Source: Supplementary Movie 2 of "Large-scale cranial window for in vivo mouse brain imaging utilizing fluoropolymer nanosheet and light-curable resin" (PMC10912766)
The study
The authors replace part of the mouse skull with a window made of a thin fluoropolymer nanosheet covered with light-curable resin (the NIRE method), and test it for two-photon imaging of the living brain at several scales.

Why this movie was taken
It is the fine-scale calcium test, related to Fig. 5. An adult wild-type C57BL/6J mouse, awake and head-fixed, received AAV-DJ-syn-jGCaMP7f in cortical layer 2/3; this indicator brightens when calcium rises. Activity is spontaneous, with no stimulus. Two-photon imaging with a 25x/1.10 NA water objective, 150 µm deep, in a field described as containing somata, dendrites and spines; frames were aligned by software. Single panel in false colour, apparently from blue (low) to red and white (high); no colour key is given, and it is unsure whether it shows raw intensity or relative change. The printed clock runs from 3.90 s to 2 min 35.22 s. Scale bar 20 µm.

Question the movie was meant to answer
Can calcium signals be followed over time in small neuronal compartments through this window, and if they change, where and when?

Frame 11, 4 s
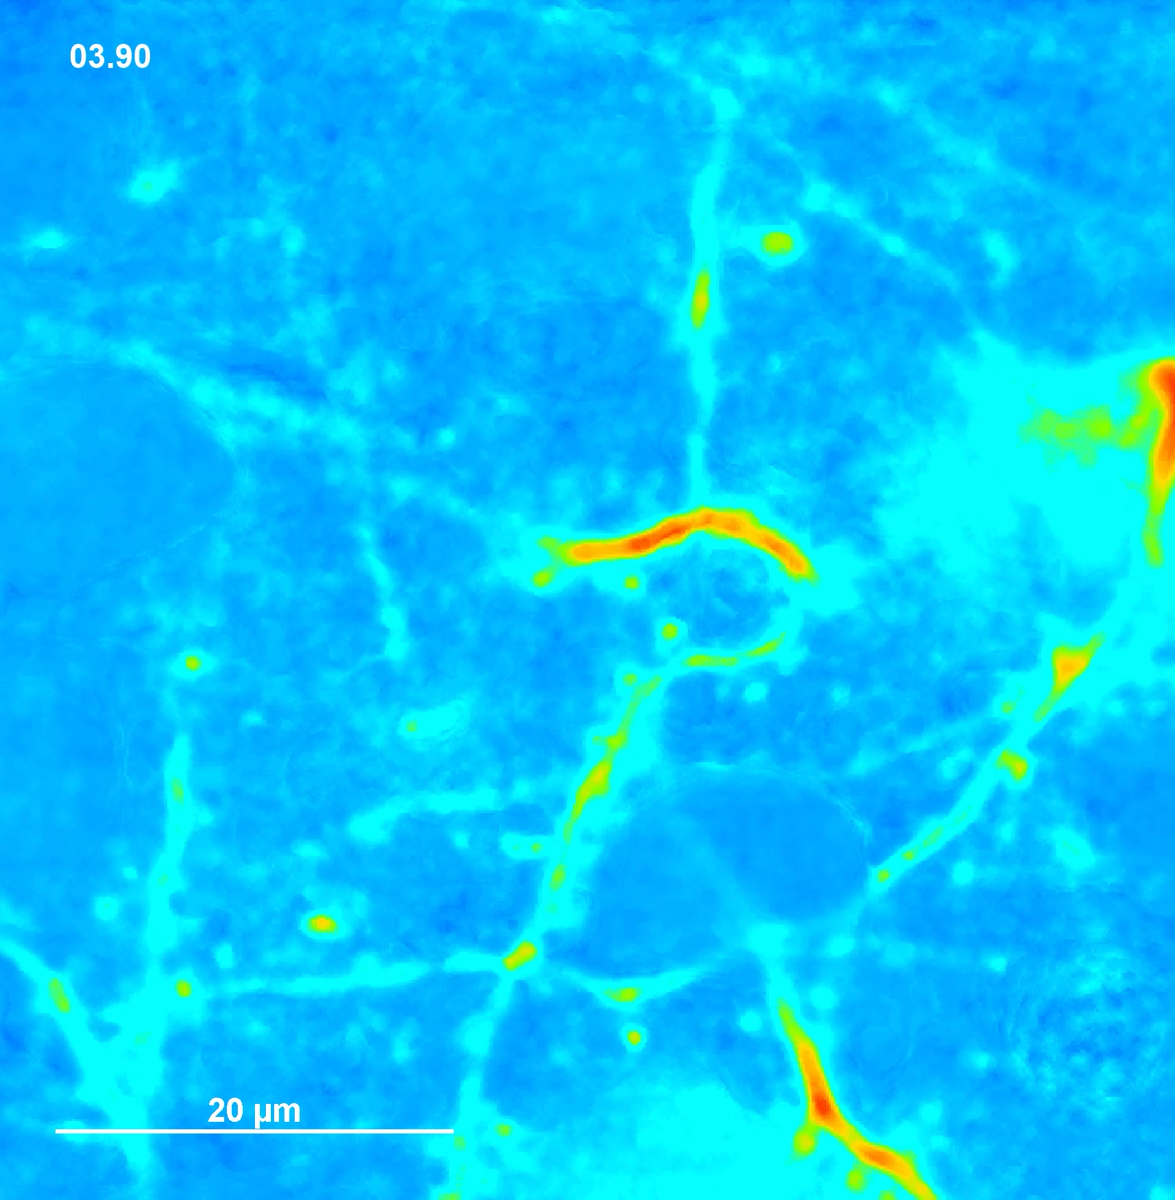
Layer 2/3 neurons of an awake mouse's cortex are expressing jGCaMP7f here, so dendrites, spines and probably some axons report their cytosolic calcium. Known physiology gives several routes for calcium to rise: glutamate opens NMDA receptors in single spines, while back-propagating action potentials and local dendritic spikes open voltage-gated channels along whole branches. Buffers, pumps and exchangers then clear it, usually within about a second, though the indicator reports this with some lag. Narrow spine necks can keep a synaptic signal inside its head. The experiment asks whether spontaneous events can be followed in such compartments, and whether they stay local or involve the whole branch.

Several neurites have just become active. A curved stretch about 13 µm long, a thicker, probably dendritic, lower branch and a process at the right edge all rose from background within roughly the last 1.5 s, and a beaded dendrite joined to the curve brightened with them. Such a rise within about a second, across branches that stay in place, fits calcium entry better than uneven indicator or process thickness. Their near-simultaneous onset suggests one neuron or shared input. Small spots beside the shafts are probably spine heads, some of them. Smooth, rounded dim areas between neurites are probably quiet cell bodies, labelled or not, or possibly vessels.

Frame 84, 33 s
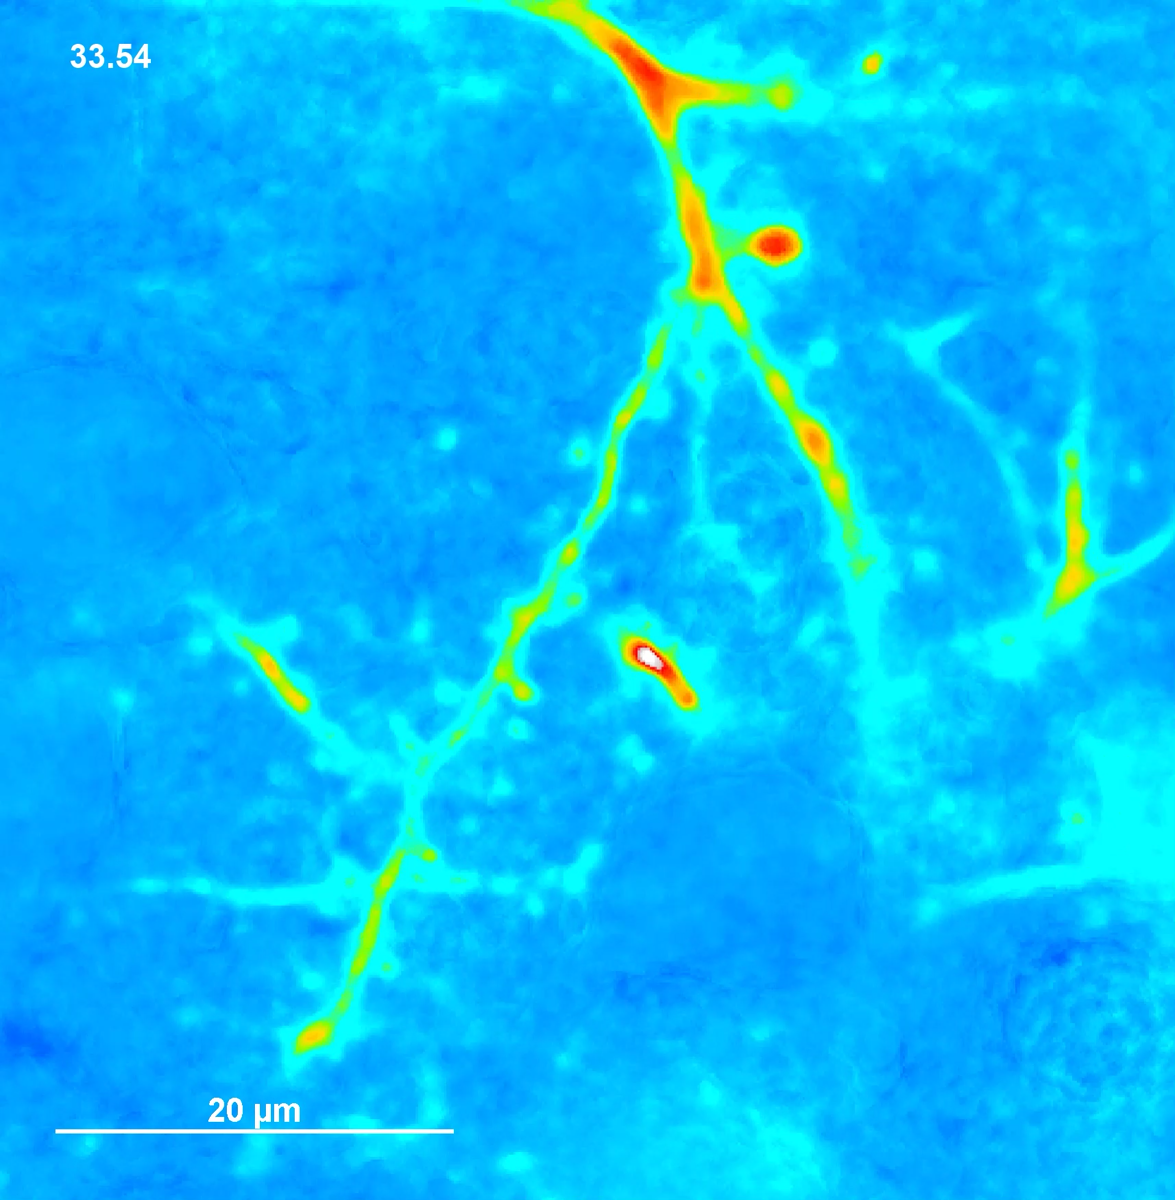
By now a different set of neurites carries high calcium, while the curved stretch and the thick lower branch have fallen to near background. Dendrites cannot grow or retract this far in 30 s, so these are probably existing processes of different neurons, nearly invisible at rest and revealed when jGCaMP7f binds calcium. The same rounded dim bodies and faint vertical neurite argue against a big focus change, though a shift of a few micrometres could still swap some thin processes.

The clearest signal fills a branching dendrite: the trunk and both daughter branches (one about 40 µm long) rose together over the last 0.8 s. This branch-wide pattern fits back-propagating action potentials or a dendritic spike better than input to a single spine. A compact spot about 2 µm wide beside the trunk behaves differently. It lit at about 31.6 s, over a second before the dendrite, saturated, and was already falling as the dendrite rose. It could be a spine driven by its own synapse, since a faint stalk points to the trunk, or a bouton or neurite of another cell.

A separate segment, about 4–5 µm long, is brighter still; it could be a local event or a neurite crossing the plane. Trunk and daughters rose too closely together to show where the dendritic signal began.

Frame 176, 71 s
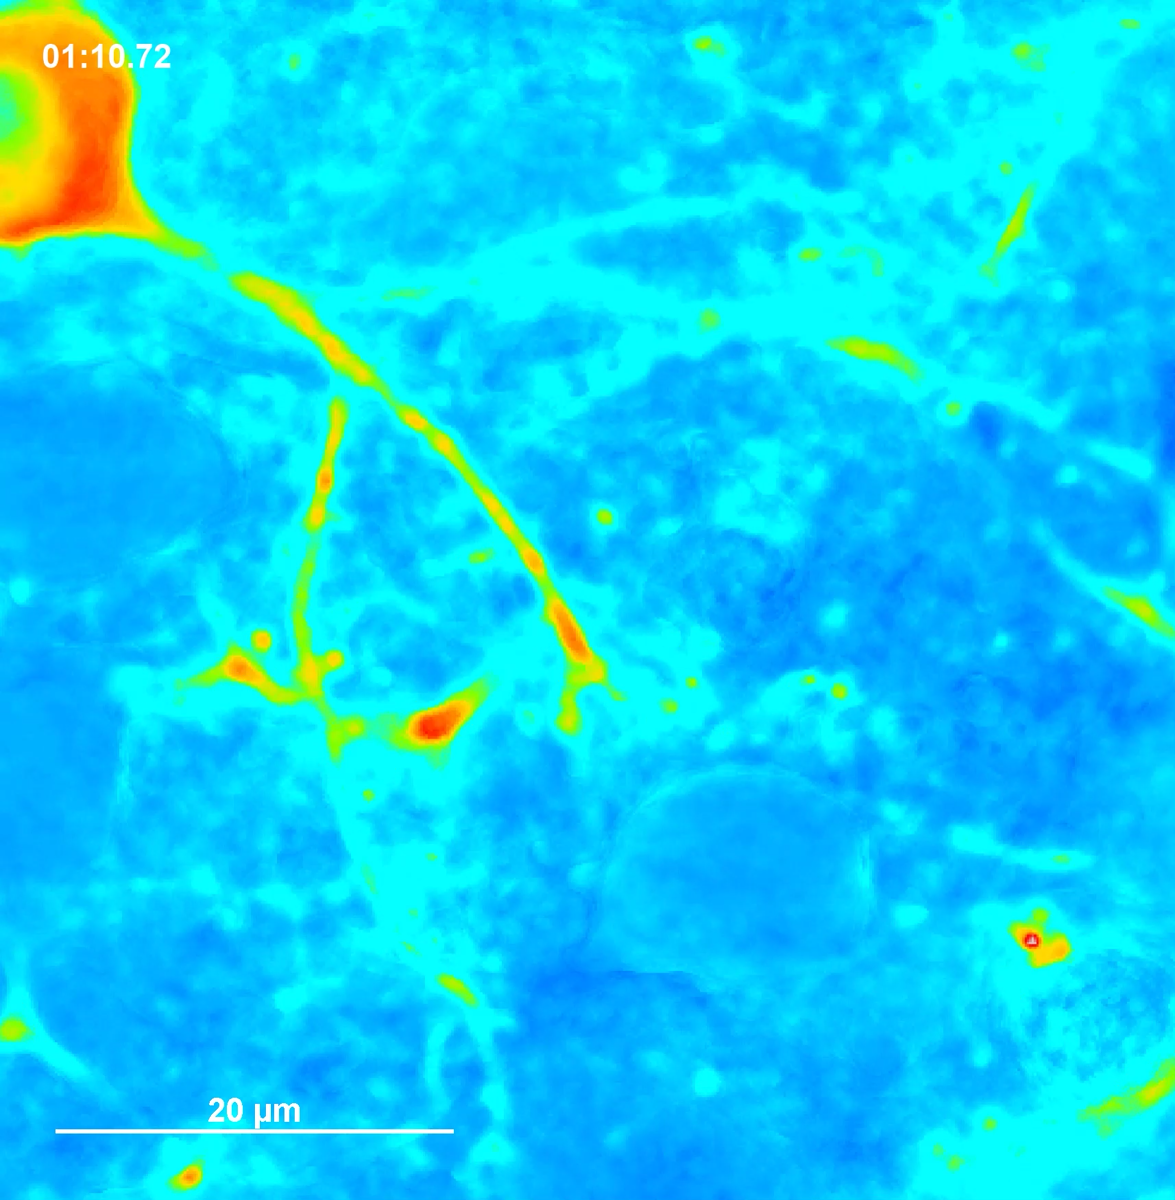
A neuron at the edge of the field now has high calcium in its cell body and in the dendrite leaving it, which stays bright for about 33 µm. Soma and dendrite rose together from 70.3 s, so the cell has most likely just fired action potentials that spread back into the dendrite, opening voltage-gated calcium channels. The pale centre of the soma is probably its nucleus, which usually contains little GCaMP. A steep process beside the dendrite, with small heads that look like spines, is probably a daughter branch.

This is not its first activity. The same soma and dendrite also lit up at about 36.7 s and again, more strongly, at 41 s, soon after the dendrite active at 33 s had faded; the dendrite recovered within seconds and the soma by about 48 s. The neuron then stayed quiet for some 20 s. Near 51 s the curved stretch and the right-edge process lit up together again, as at 4 s. Before each episode this soma was hard to tell from background, so the remaining dim bodies may also be quiet labelled neurons.

Neuropil signal is also higher, perhaps from other active or out-of-focus processes. Even at about 0.4 s per frame, soma and dendrite rise too closely together to show the direction of spread.

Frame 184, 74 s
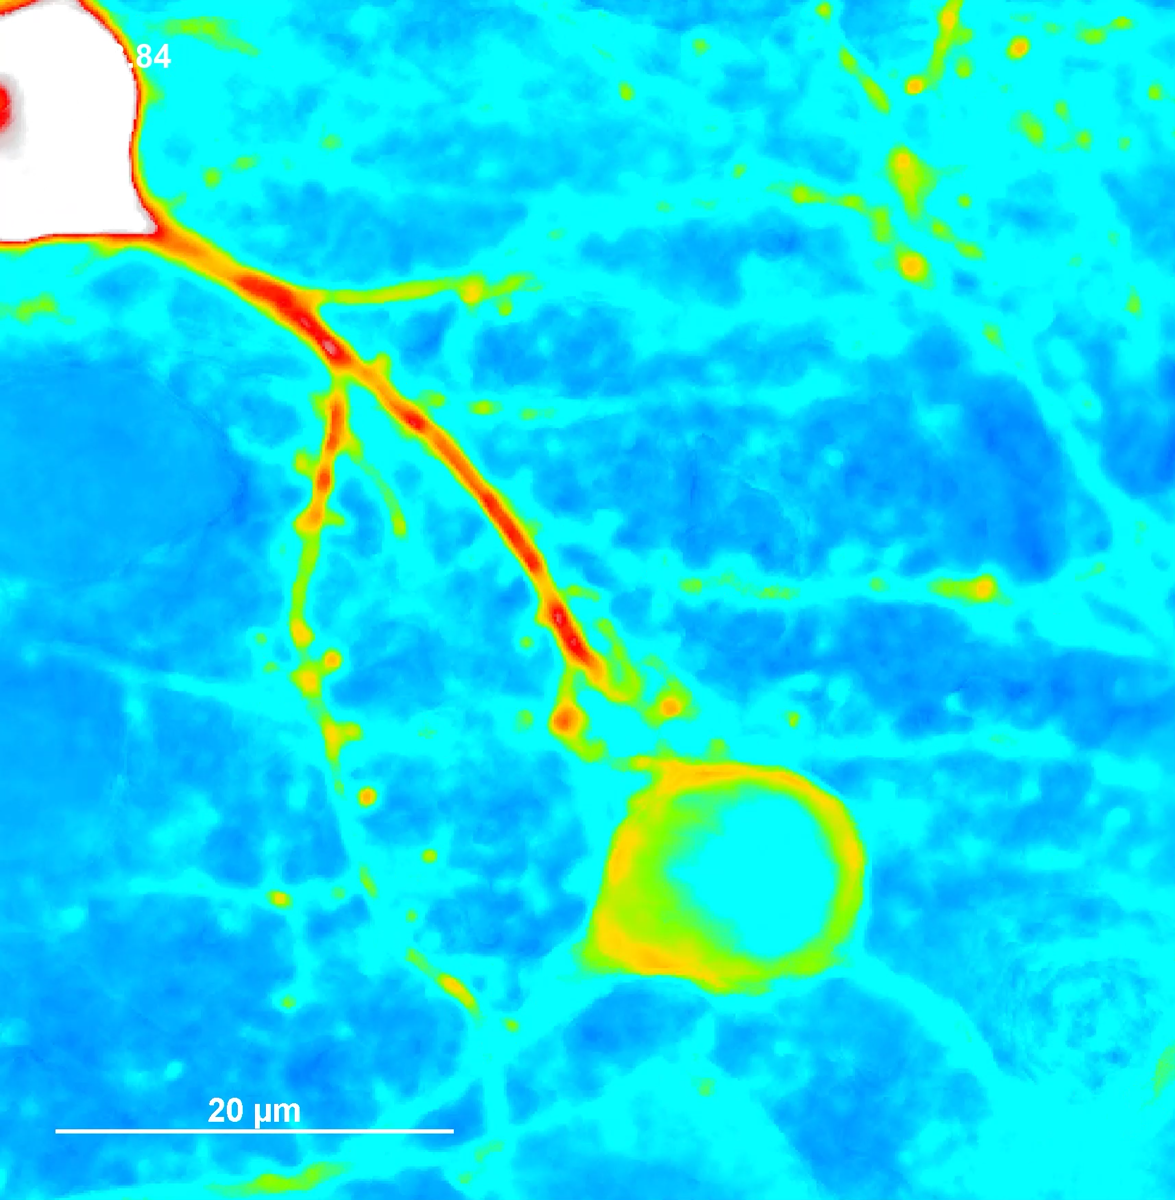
A second neuron has now joined the first. Its cell body, one of the dim rounded bodies, was still dark at about 73.5 s, and calcium rose around its whole cytoplasmic rim within roughly 0.4 s. Such speed fits action potentials opening voltage-gated channels far better than slow release from stores. The nucleus stays much dimmer, and faint processes leaving the soma also brighten. So this body at least was a quiet labelled neuron; its neighbour to the left stays dark.

The first neuron has fired a second, stronger burst. Its dendrite had faded to near background by about 72.3 s, while its soma fell only partly; at 73.1 s both rose again, the soma saturated the display, and the dendrite is still brightening. The steep process now clearly joins that dendrite, confirming it as a daughter branch, and another branch and several spine-like heads also light up, as expected for back-propagation. A short bright segment nearby has faded, so it probably belonged to another neurite.

The second cell rose about 0.8 s after the first cell's new burst. Shared input could recruit both cells, but the movie cannot show a connection between them.

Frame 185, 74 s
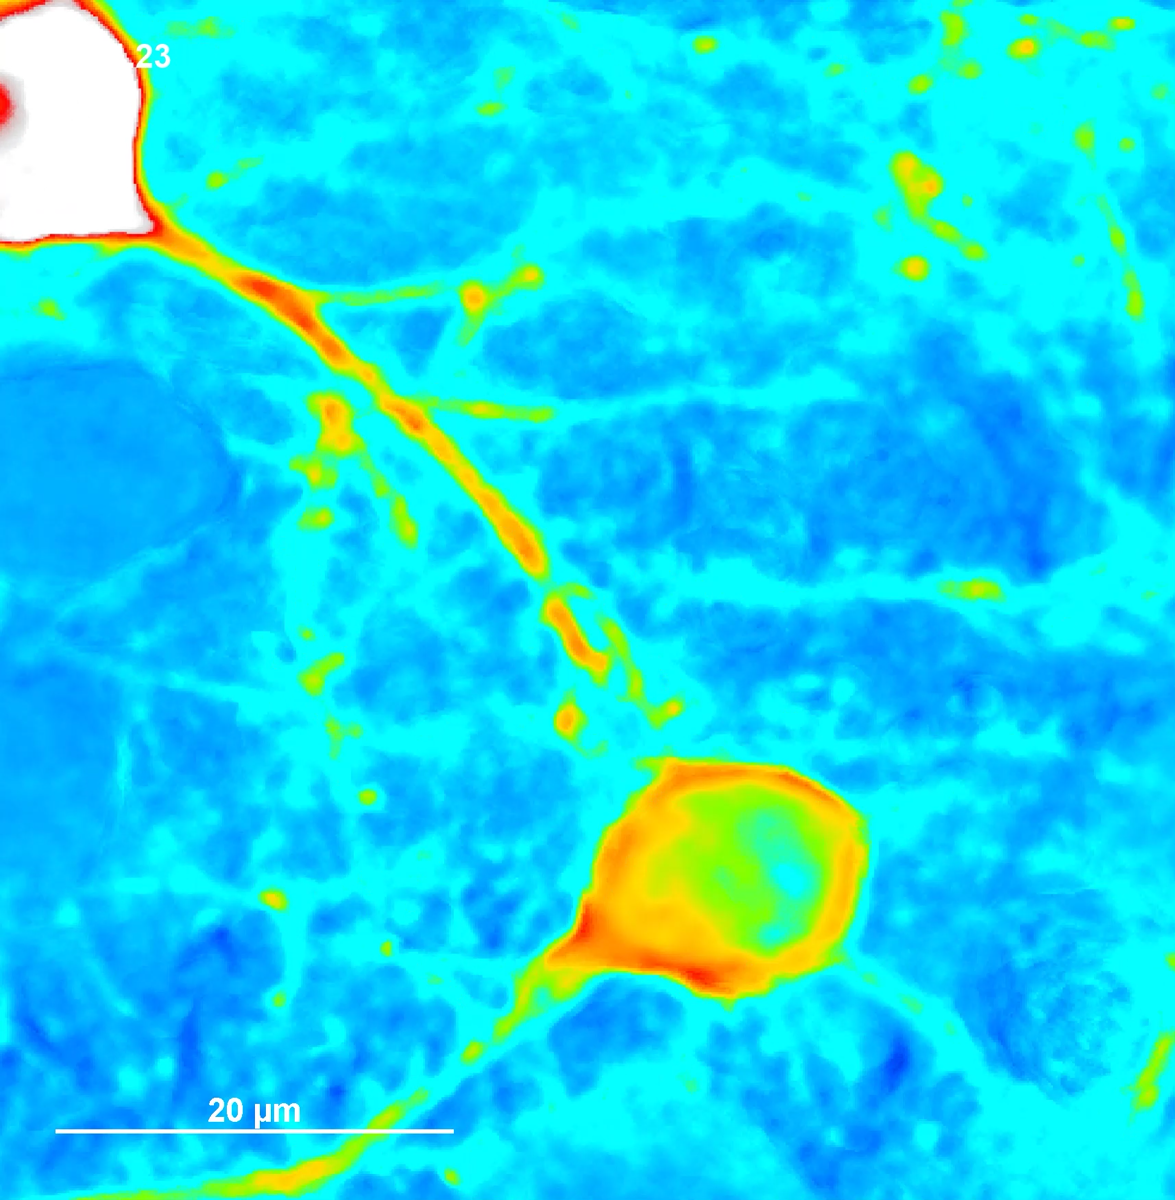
Calcium is still climbing in the second neuron while it has begun to fall in the first neuron's dendrites. About 0.4 s on, the second soma's cytoplasm is brighter, and a dendrite leaving its lower corner now shines for about 25 µm. Soma and dendrite rising together fits further spikes with back-propagation, plus some indicator lag. A distal stretch was already bright earlier, so I cannot say which way the signal spread.

This cell's nuclear region, dim until now, is catching up. Calcium probably diffuses in through nuclear pores and reports on a little indicator there, though bright cytoplasm above or below the nucleus could contribute. In cultured hippocampal neurons calcium crosses the nuclear envelope without a detectable barrier (PMC1950097).

In the first neuron the main dendrite dims and its thin daughter branch fades further, but the soma still saturates the display, which hides any decline. Thin processes have more membrane per volume, so pumps clear them faster. One side process brightens instead of fading; its opposite course suggests it is not part of this arbor but another neurite becoming active where it crosses. The left neighbour stays quiet.

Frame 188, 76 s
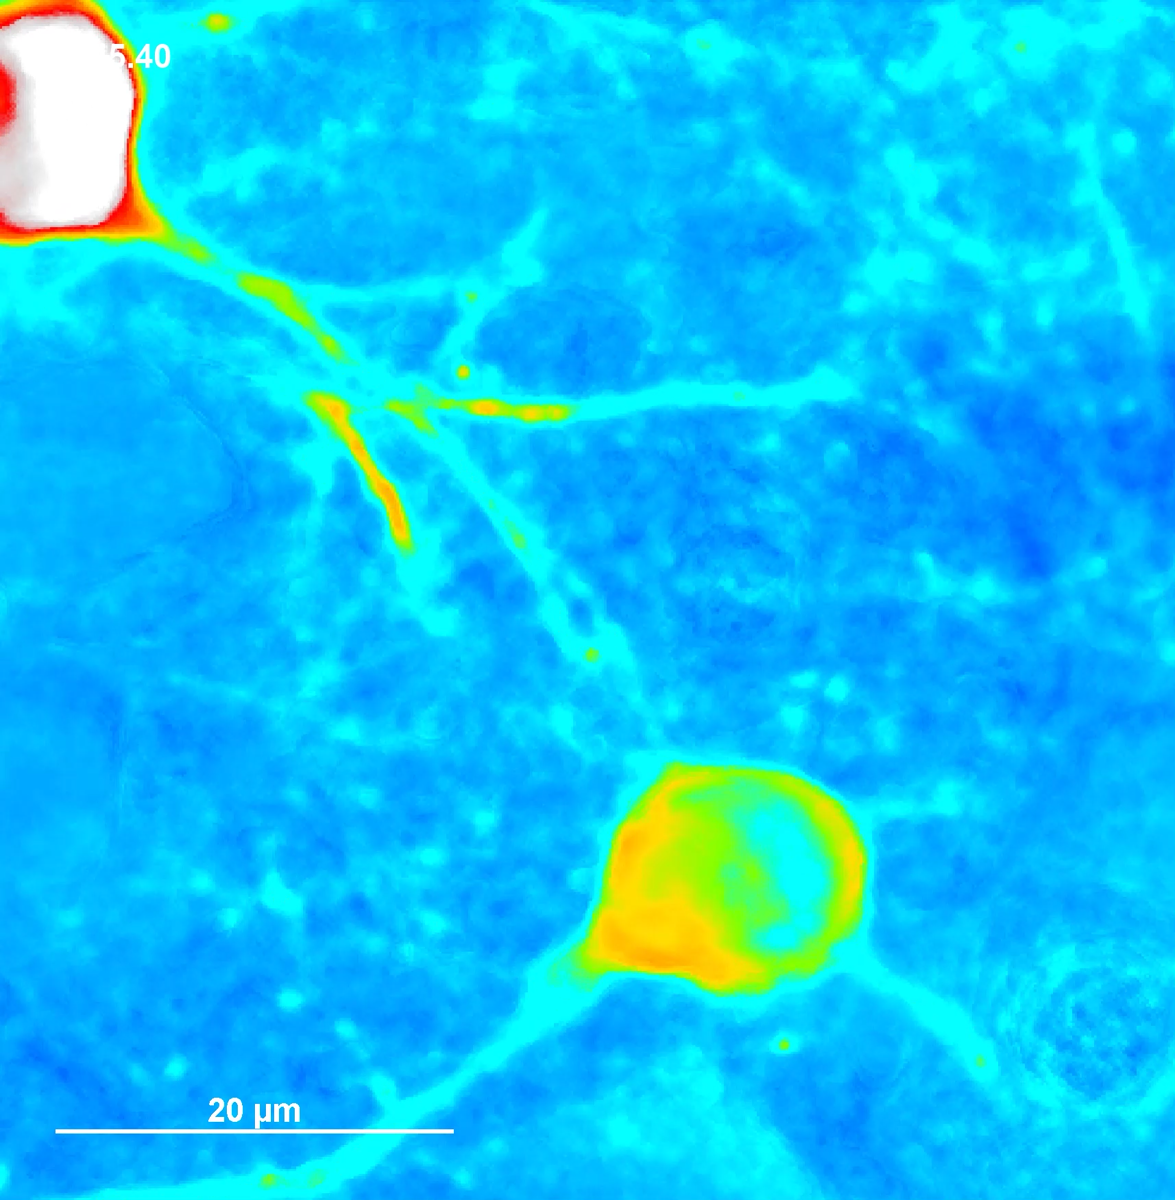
Both neurons are now clearing calcium, and their dendrites recover ahead of their somata. Over about 1.2 s the first neuron's main dendrite falls steadily, its far half to near background while the part nearer the soma stays moderate. The second neuron's lower dendrite drops similarly, but its soma only modestly. This fits spiking that has slowed or stopped, with pumps and exchangers working fastest where membrane is large relative to volume. The first soma still saturates the display, but the saturated area is shrinking, so its decline is beginning to show.

The second cell's nuclear region dims at least as fast as its rim, which favours cytoplasm above or below the nucleus over the nuclear entry I suggested, or means that a brief burst loads the nucleus only weakly.

A third neurite does the opposite. Its two limbs, a segment about 8 µm long and a longer, straighter side process, meet beside the fading dendrite and brighten together, reaching a common level by about 75 s. Their shared course marks them as branches of one process with its own activity, from synaptic input, a local spike or back-propagation from an unseen soma; a small focus shift would not easily pair them so closely.

